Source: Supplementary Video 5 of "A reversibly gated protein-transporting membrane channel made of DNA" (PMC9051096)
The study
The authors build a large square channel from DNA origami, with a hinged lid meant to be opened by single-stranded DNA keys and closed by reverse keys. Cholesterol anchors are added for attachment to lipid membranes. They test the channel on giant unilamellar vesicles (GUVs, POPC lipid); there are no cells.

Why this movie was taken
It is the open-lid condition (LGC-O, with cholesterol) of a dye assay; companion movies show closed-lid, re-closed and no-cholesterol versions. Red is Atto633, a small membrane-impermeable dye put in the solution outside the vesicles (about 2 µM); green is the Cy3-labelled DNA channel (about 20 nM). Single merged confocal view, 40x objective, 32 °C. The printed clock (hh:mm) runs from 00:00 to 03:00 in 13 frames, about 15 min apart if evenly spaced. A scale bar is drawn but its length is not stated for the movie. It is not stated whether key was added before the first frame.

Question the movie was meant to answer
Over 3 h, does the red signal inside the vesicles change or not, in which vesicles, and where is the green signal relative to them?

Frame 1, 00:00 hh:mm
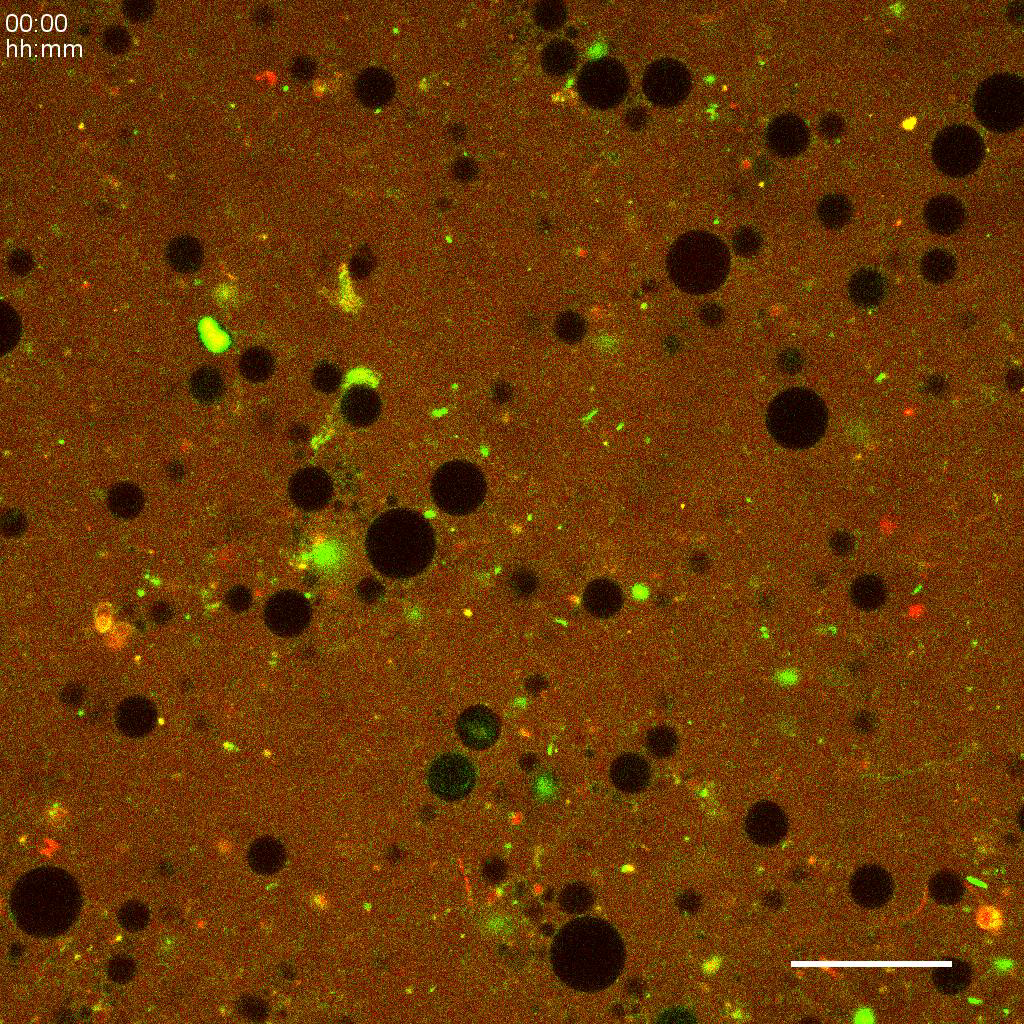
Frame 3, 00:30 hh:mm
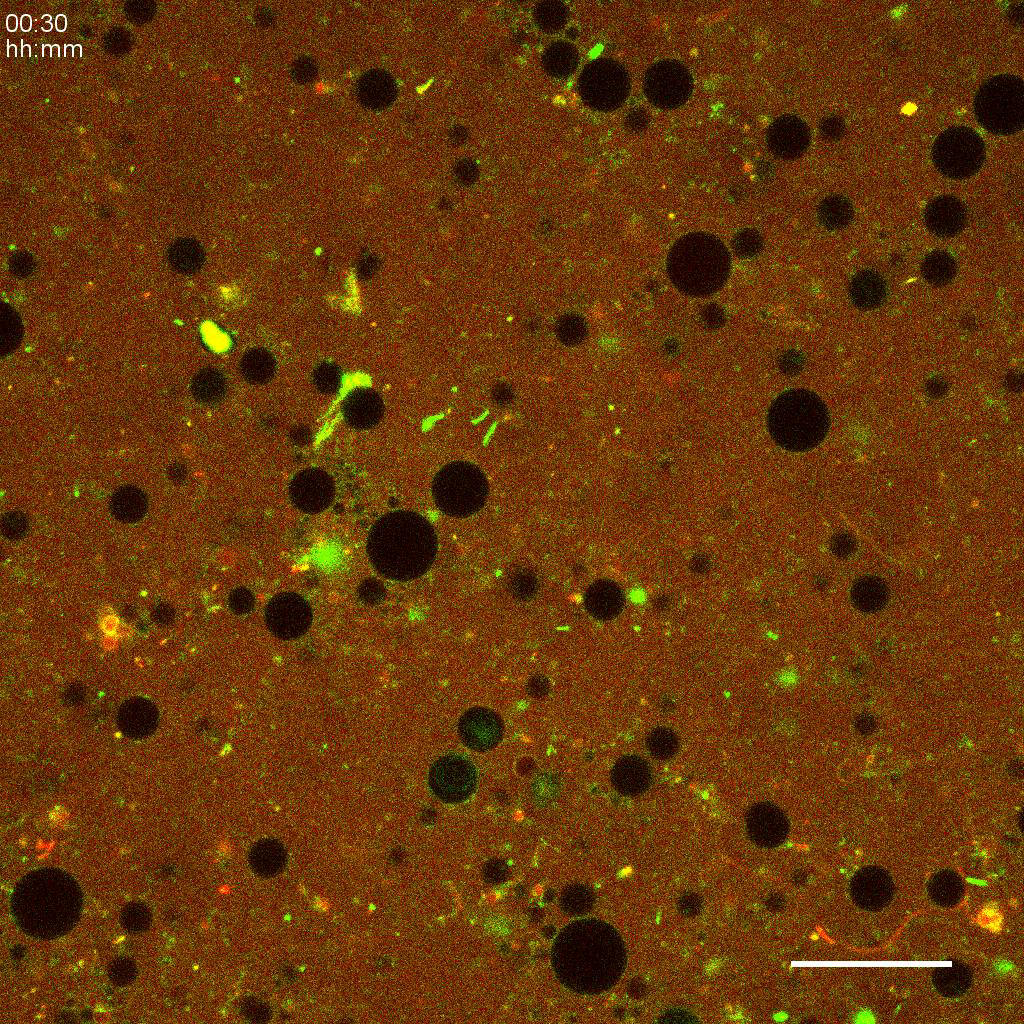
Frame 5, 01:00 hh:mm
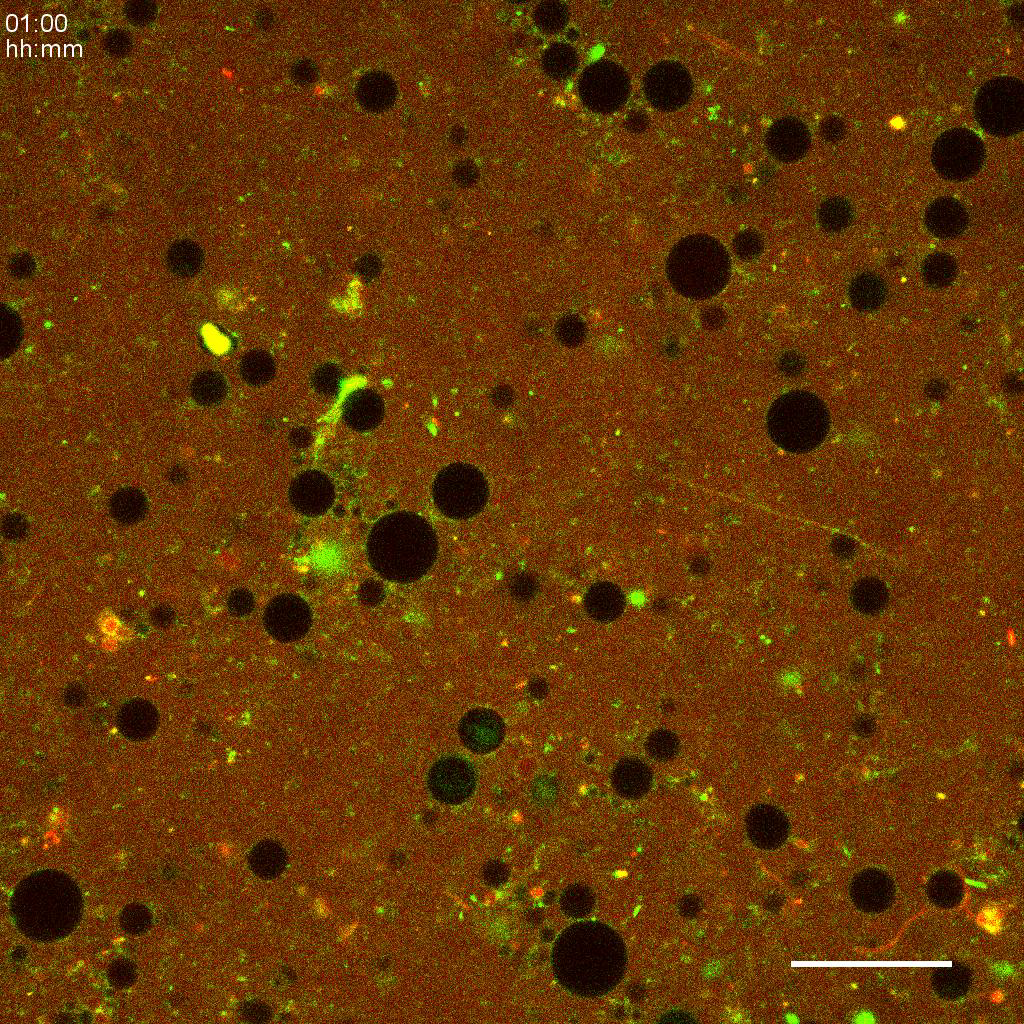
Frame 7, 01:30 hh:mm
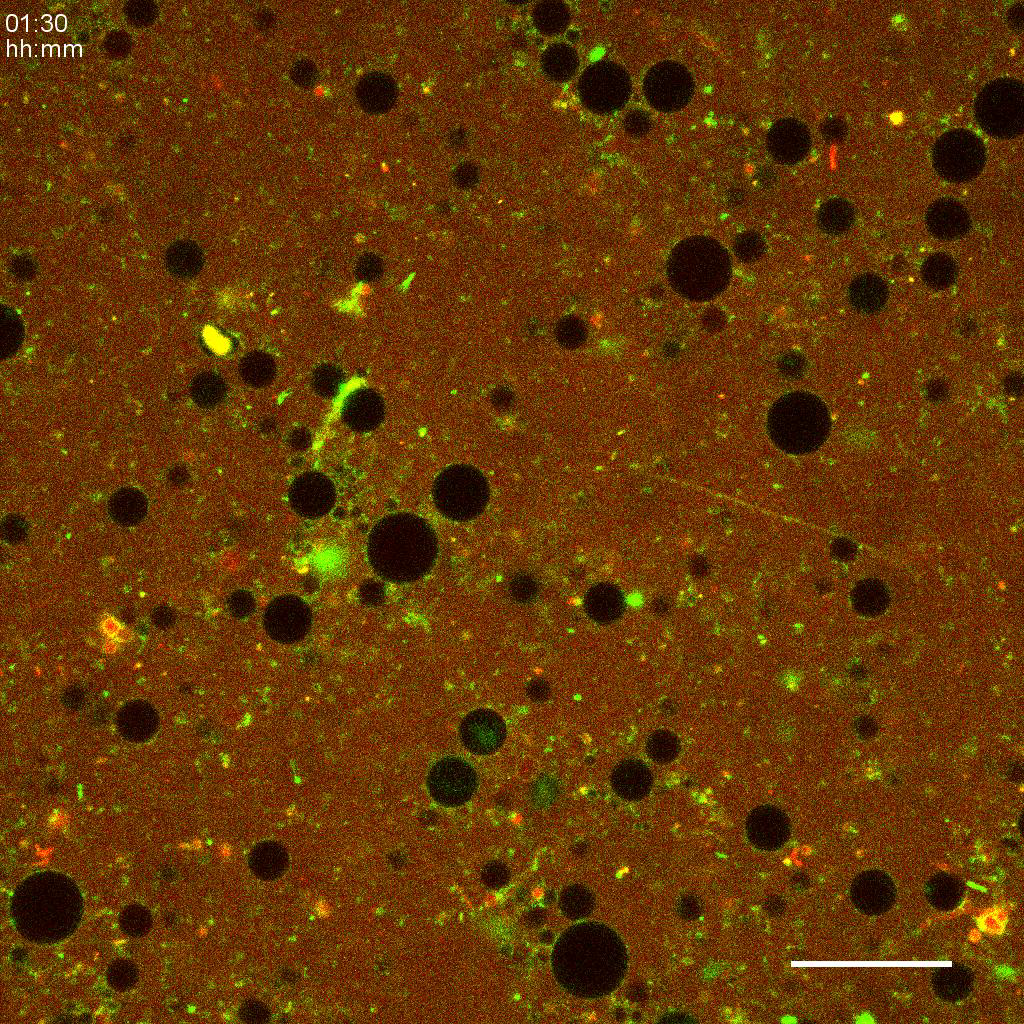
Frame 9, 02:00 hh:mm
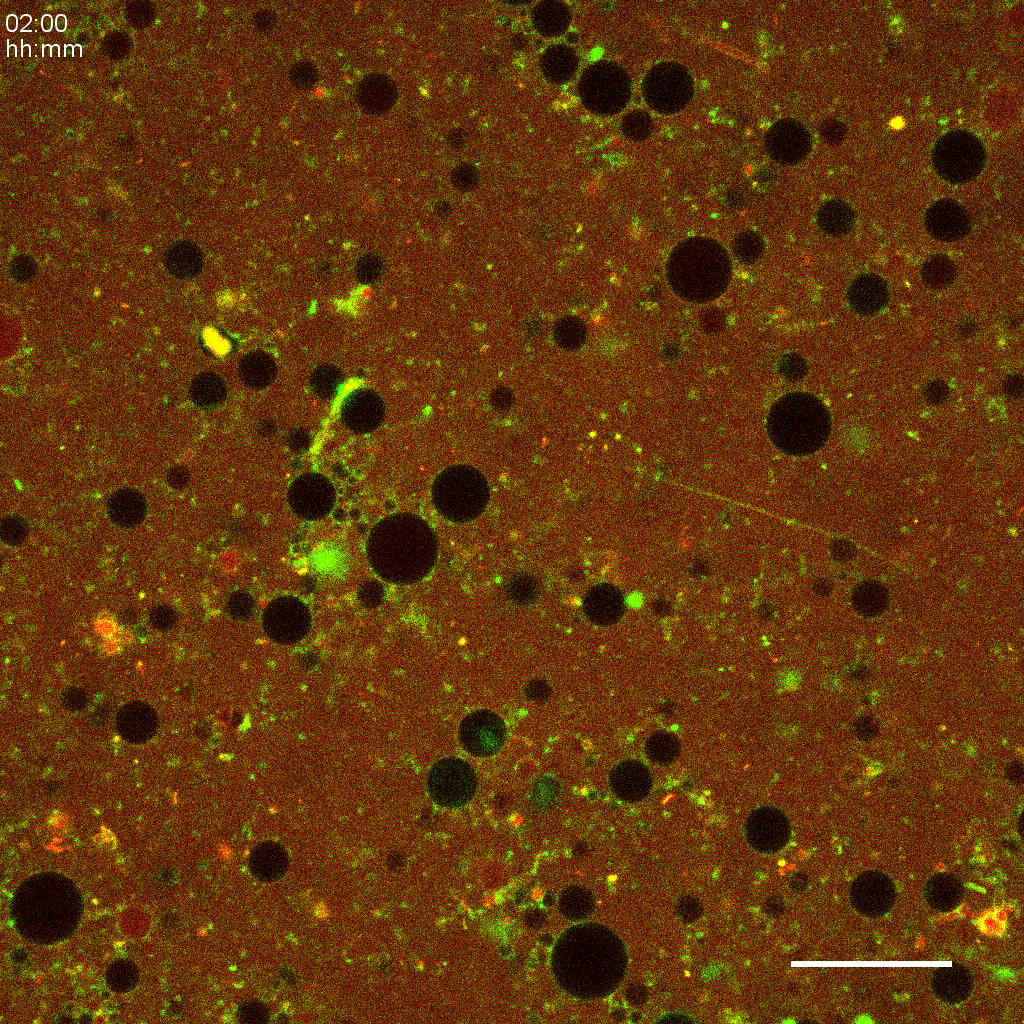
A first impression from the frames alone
The largest vesicles become permeable far more often than mid-sized ones. Seen: by 03:00 eight of the ten largest measured vesicles have filled with Atto633, against 4 of 33 mid-sized ones, although all share the same bath and sit side by side. Established: if each membrane gains pores independently at a rate set by area, large vesicles should fill more often, but a larger lumen also needs more dye to reach the bath level. Inference: the contrast looks steeper than area alone would give, so tension, low curvature, defect content or lamellarity may control whether the channel inserts. Mid-sized vesicles could also be more often multilamellar. The numbers are small and come from one field.

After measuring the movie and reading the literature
Biggest vesicles fill more often in one field
In one field 8 of the 10 biggest vesicles filled with dye against 4 of 35 mid-sized ones, but 5 of 18 of the smallest filled too, and in a larger sister movie the biggest filled no more often (10 of 17) than their extra membrane area would predict.

The vesicles share one bath of small red dye and a DNA channel with its lid open. The first reader saw the biggest vesicles fill while mid-sized ones did not. I tracked 60 vesicles that began dark. The count holds: 8 of the 10 largest filled, against 4 of 35 at 13-24.5 px. Bath brightness is steady, clipping small and drift smooth, so display does not explain it.

The wider pattern is less tidy. Of the smallest vesicles, under 14 px, 5 of 18 filled, and over all 60 radius does not separate filled from unfilled (p = 0.16). Fitted filling depends on radius with exponent 1.5 (0.0-2.9) for all and 3.0 (1.0-4.9) from 13 px up. Membrane area would give 2, inside both ranges. Dropping everything below 16 px gives 5 and excludes area, and area predicts at most 5.6 of the ten largest against 8 seen. These last results favour the reader, but the cuts were set after looking.

The best available test is the sister movie with the same open channel and GFP as cargo: 65 of 164 filled, exponent 1.3 (0.5-2.0), and 10 of the 17 largest filled where area predicts 12.8. A size trend repeats; the steep one does not. The lidless-channel movie shows no trend in 26 vesicles, and one of its fits even rejects area (p = 0.037), so area scaling is adequate rather than proven. In the closed-lid and re-closed movies 0 of 55 and 0 of 105 filled, so large size alone does not cause leakage there. Those movies cannot test size bias, and the no-cholesterol movie was not measured.

The channel coat at the rim is no brighter on larger vesicles, and fills are not clustered. Lamellarity, tension and true size are untested: there is no lipid dye and no z-stack. Green inside filled vesicles also rises to about half of bath, which may be crosstalk.

The source paper counts the percentage of vesicles filled and shows single traces with a long wait and then a jump. I found no split by diameter, though several supplementary control figures and the source data were not opened. The nearest result is a 2016 DNA origami pore in the same assay: a wait, sudden influx, and a rate that correlates with surface area (PMC5036142). It measured speed in vesicles that filled, not which ones fill.

Conclusion: the contrast is real in this field. The proposed special mechanism is not supported. An area-scaled chance of perforation plus small numbers is sufficient, at about 65%.

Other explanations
1. Hazard steeper than area (tension, low curvature, defects): about 12%. For: 8/10 large against 1/26 at 16-24.5 px. Against: full-range fit; 5/18 of the smallest fill; GFP 10/17 against 12.8 expected; no trend in LGC-N. Tension and defects were not measurable.
2. Multilamellar or oily mid-sized vesicles: about 8%. Untested, no lipid dye. Green rim brightness does not vary with radius (rho -0.04, p = 0.79), which argues against unequal channel binding, not against lamellarity.
3. Slice geometry: one plane near the slide cuts vesicles at different heights, and small ones look blurred and start at 0.35-0.48 of bath, so true size and detection are uncertain at the small end. About 7% as main cause, probably contributing; untested, no z-stack.
4. Weak or no true size dependence, with chance giving the main-movie contrast: about 5%. For: LGC-N alpha 0; main movie all sizes p = 0.16. Against: GFP p = 0.004.
5. Rupture or leakage unrelated to the open channel: about 3%. Against: filled vesicles keep their shape; 0/160 fills in the two lid-closed movies; the paper's 500 kDa dextran control (read). Lumen green does rise, to 0.44-0.51 of bath from about 0.07-0.18 in unfilled vesicles: either colour crosstalk or some labelled material entering, unresolved.
A regional leaky patch is not indicated: filled vesicles are not clustered once size class is fixed (p = 0.25).

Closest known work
PMC5036142 (opened; text, not its figures) is nearest: a T-shaped DNA origami pore in the same Atto633 GUV influx assay. Same: adsorption, a lag of about 1 h, then sudden filling; larger vesicles fill faster, with normalised influx rate correlating with surface area (Fig. 3f), read as simultaneous insertion of a number of channels proportional to area. Different: they plot the rate in vesicles that fill, not the fraction of each size that fills; smaller pore, no lid. What is left as new is only the fraction filled by size for a lidded wide channel.
PMC9280716 (opened): GUVs with antimicrobial peptides; traps select 20-25 um vesicles; no size test found.
PMC9051096 (source, opened): no size analysis found.
PMC6906287 (9 nm DNA nanopore) and PMC12415194 (all-or-none leakage): openings seen only, not opened.

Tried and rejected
Bleaching, saturation and drift as causes (none adequate). Spatial clustering of fills (p = 0.25). Green rim brightness as the cause (no relation with radius; in the largest class filled rims 1.20-1.63, unfilled median 1.31). Edge vesicles: excluding them leaves 7/9 large and does not change the conclusion. Fill rule: 0.75 of bath and the paper's rise above 0.5 both give 16 filled. LGC-N was tracked from frames 2 and 3 because its field changes after frame 1; few vesicles survive and at least one late jump (0.47 to 1.56) may be debris, not filling. A first multi-movie script returned nothing and was rewritten. In the GFP movie several ratios exceed 1.3, so the local bath is underestimated in crowded regions; scoring could err for some vesicles.

